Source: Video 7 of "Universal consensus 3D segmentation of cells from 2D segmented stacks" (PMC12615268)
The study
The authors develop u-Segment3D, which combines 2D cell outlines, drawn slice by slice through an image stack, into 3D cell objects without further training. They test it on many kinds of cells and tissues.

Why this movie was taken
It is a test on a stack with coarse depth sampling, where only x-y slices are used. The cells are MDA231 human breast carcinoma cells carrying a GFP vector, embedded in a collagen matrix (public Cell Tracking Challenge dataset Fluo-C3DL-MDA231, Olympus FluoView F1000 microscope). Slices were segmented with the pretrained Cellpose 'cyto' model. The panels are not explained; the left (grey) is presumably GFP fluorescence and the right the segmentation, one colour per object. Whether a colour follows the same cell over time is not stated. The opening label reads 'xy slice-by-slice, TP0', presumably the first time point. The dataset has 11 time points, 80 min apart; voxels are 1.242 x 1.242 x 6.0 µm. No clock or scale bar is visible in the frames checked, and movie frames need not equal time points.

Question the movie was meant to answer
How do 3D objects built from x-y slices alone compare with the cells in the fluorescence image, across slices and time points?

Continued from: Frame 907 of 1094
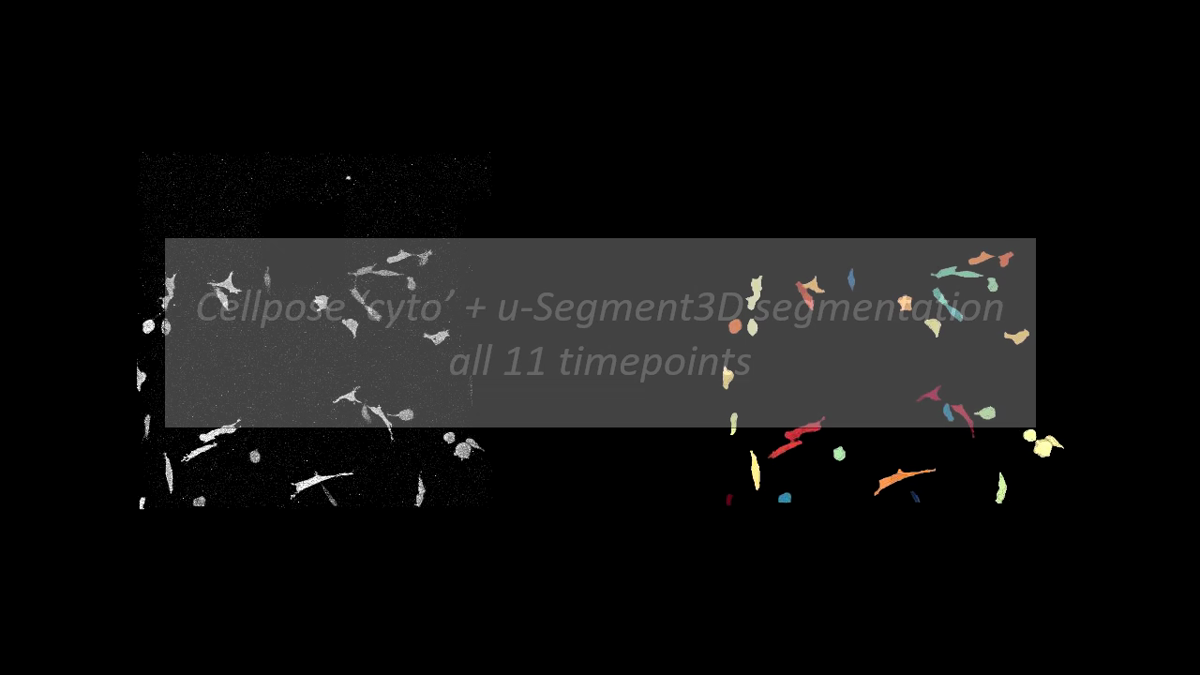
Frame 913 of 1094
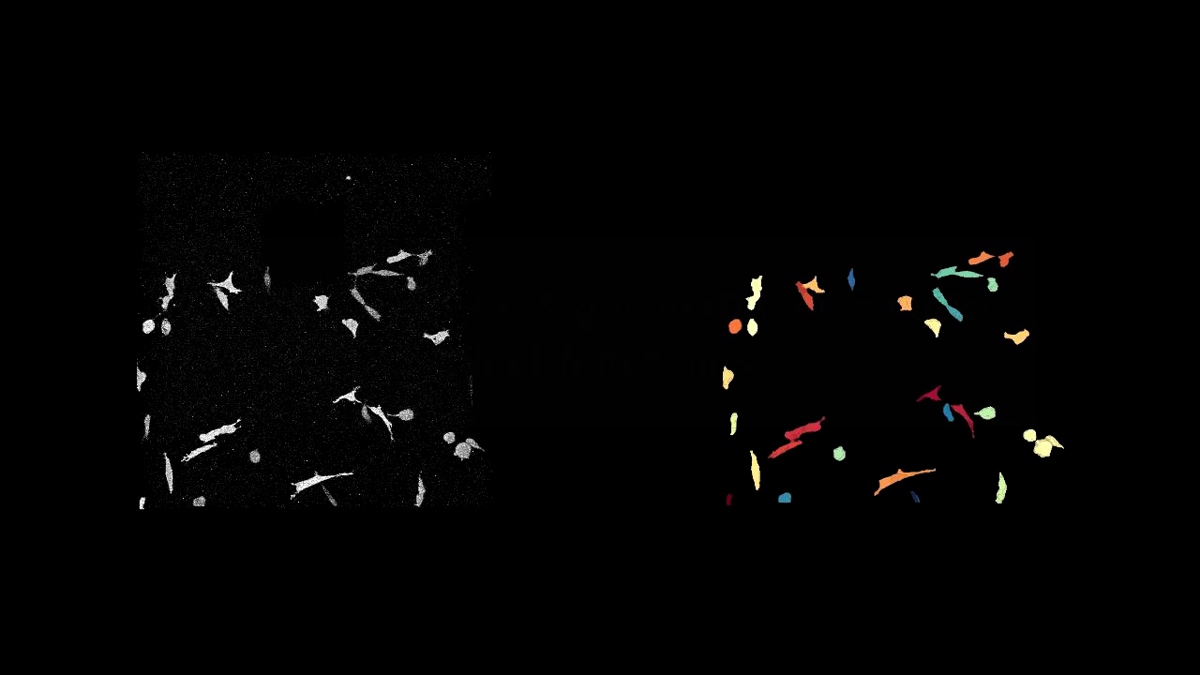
The MDA231 cells did not visibly change. With the title now gone, every spindle, branched cell and rounded body has the same place, outline and mask as before, so the first time point is still displayed and no migration or division can be inferred.

The full view does give a baseline for how the population is arranged. The elongated cells point in many directions, with near-vertical spindles close to the left border and oblique or nearly level ones elsewhere. This argues against a single stretch or flow having aligned the whole gel, and suggests that each cell follows local collagen fibres, though these are not imaged. If so, the cells should disperse along different axes rather than move as a stream, whereas a common shift would point to gel or stage drift.

Several bodies meet the left or lower border, so a later change in cell number could come from cells crossing the edge of the imaged volume, not only from division or death.

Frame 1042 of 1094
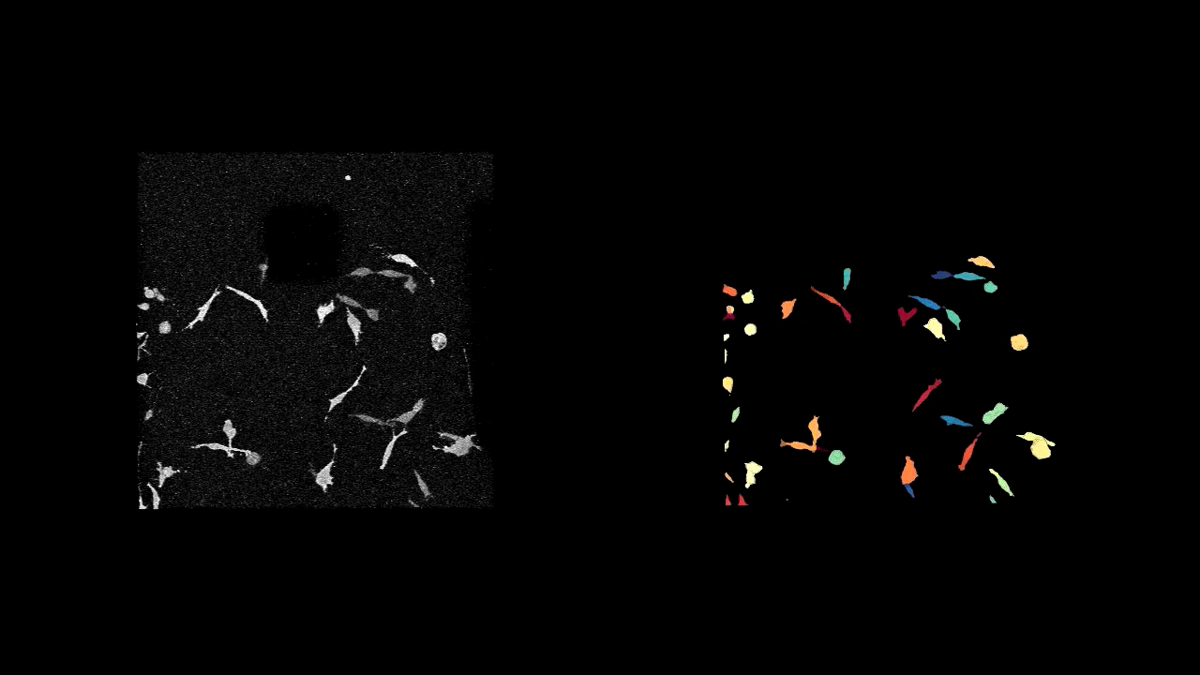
The MDA231 cells are now remodelling and moving through collagen as the time series runs, while the compact GFP spot stays within about 4 µm, arguing against whole-gel drift. The star-shaped cell and its limb part within two time steps and later stretch into two long spindles, favouring two touching cells. The paired spindles also separate. One rounds up for about six time points, stays single, then becomes teardrop-shaped and extends a thin protrusion to its partner, where their masks fuse. Other rounded cells also respread without dividing, so rounding here is mostly reversible, probably through changing collagen adhesion and actomyosin contraction, rather than mitosis. The lower arm of the V-shaped group comes apart at its waist into two bodies, while the upper arm stays linked. The long branched cell shortens from about 120 to 50 µm with little net travel.

The spreading cell near the right border rounds early and stays round. Dark gaps in its GFP suggest vacuoles, so poor health fits better than ordinary mitosis.

At the final step only the masks change; the GFP view stays one step behind. A star-derived spindle's shorter mask therefore does not show a lost tail. The other spindle's two mask shades also occur when the views match, suggesting a real split. Background flicker reflects display scaling, not GFP expression.

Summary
MDA231 carcinoma cells in collagen switch between rounded, spindle and branched shapes, probably as actin extension, collagen adhesion and actomyosin contraction change, although GFP reports only cell shape. Rounded and elongated forms of this line also coexist in collagen in other work (PMC3711811). Frames 43–913 all show time point 0. The early held plane missed the cell bodies; the scan then cut through them (175–238), and all depths together revealed about thirty cells in several layers (304–334). Rotation (460–838) showed many spindles lying nearly parallel to the slices and exposed several apparent contacts as projection.

Biological change appears only afterwards. By frame 1042, about 12 h in if each change is one 80 min step, the star-shaped cell and its limb have become two long spindles. The paired spindles have separated; one stayed round for about six time points, then extended back to its partner. The long branched cell has shortened from about 120 to 50 µm with little net travel. The fixed GFP spot argues against whole-gel drift. Several cells round and respread without dividing; no division or death can be established.

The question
The movie answers partly. Joining x-y slices recovers most GFP-filled bodies as coherent objects in number, position and gross shape (235, 304, 838), and this largely holds at later time points when both views show the same one. Fine structure is weaker: masks drop tapering tails (238), the strand between the V-shaped group's arms (586), dim cell parts in the last plane of the layer, and a thin, dim streak at the right border that is real in several planes. Touching cells are ambiguous: the paired spindles' masks fuse and one long spindle repeatedly carries two shades. Depth is hard to judge, because cells look like thin discs edge-on (460, 712), probably from uncorrected slice spacing. Twice in the series the GFP view fails to advance with the masks, including at frame 1042, so side-by-side differences there partly compare different times. With no manual reference, alternative method or confirmed tracking, accuracy and temporal consistency cannot be measured.

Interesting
First, the once-spreading cell near the right border rounds early and stays round and undivided, with dark, GFP-poor gaps suggesting vacuoles, while other rounded cells respread. It could be unhealthy, arrested in mitosis or weakly adherent. I am fairly sure it persists, but not of the cause. A chromosome marker, a death dye and shorter intervals would distinguish these.

Second, cells part and apparently meet again: the star-shaped pair separates, while a formerly paired spindle rounds, respreads and reaches its partner. This could reflect transient adhesion or a shared collagen track. I am moderately sure of the separations, but contact is uncertain. Membrane labels in two colours, with collagen reflection imaging, would test it.

Third, the V-shaped group's waisted pairs behave differently. The lower pair comes apart into two bodies partway through the series, so it was probably two cells; the upper pair stays linked end to end, and the strand between the arms is gone. They could be daughters or cells following one track. Confidence in kinship is low, since identity is untracked. Lineage tracing and a midbody marker would help.

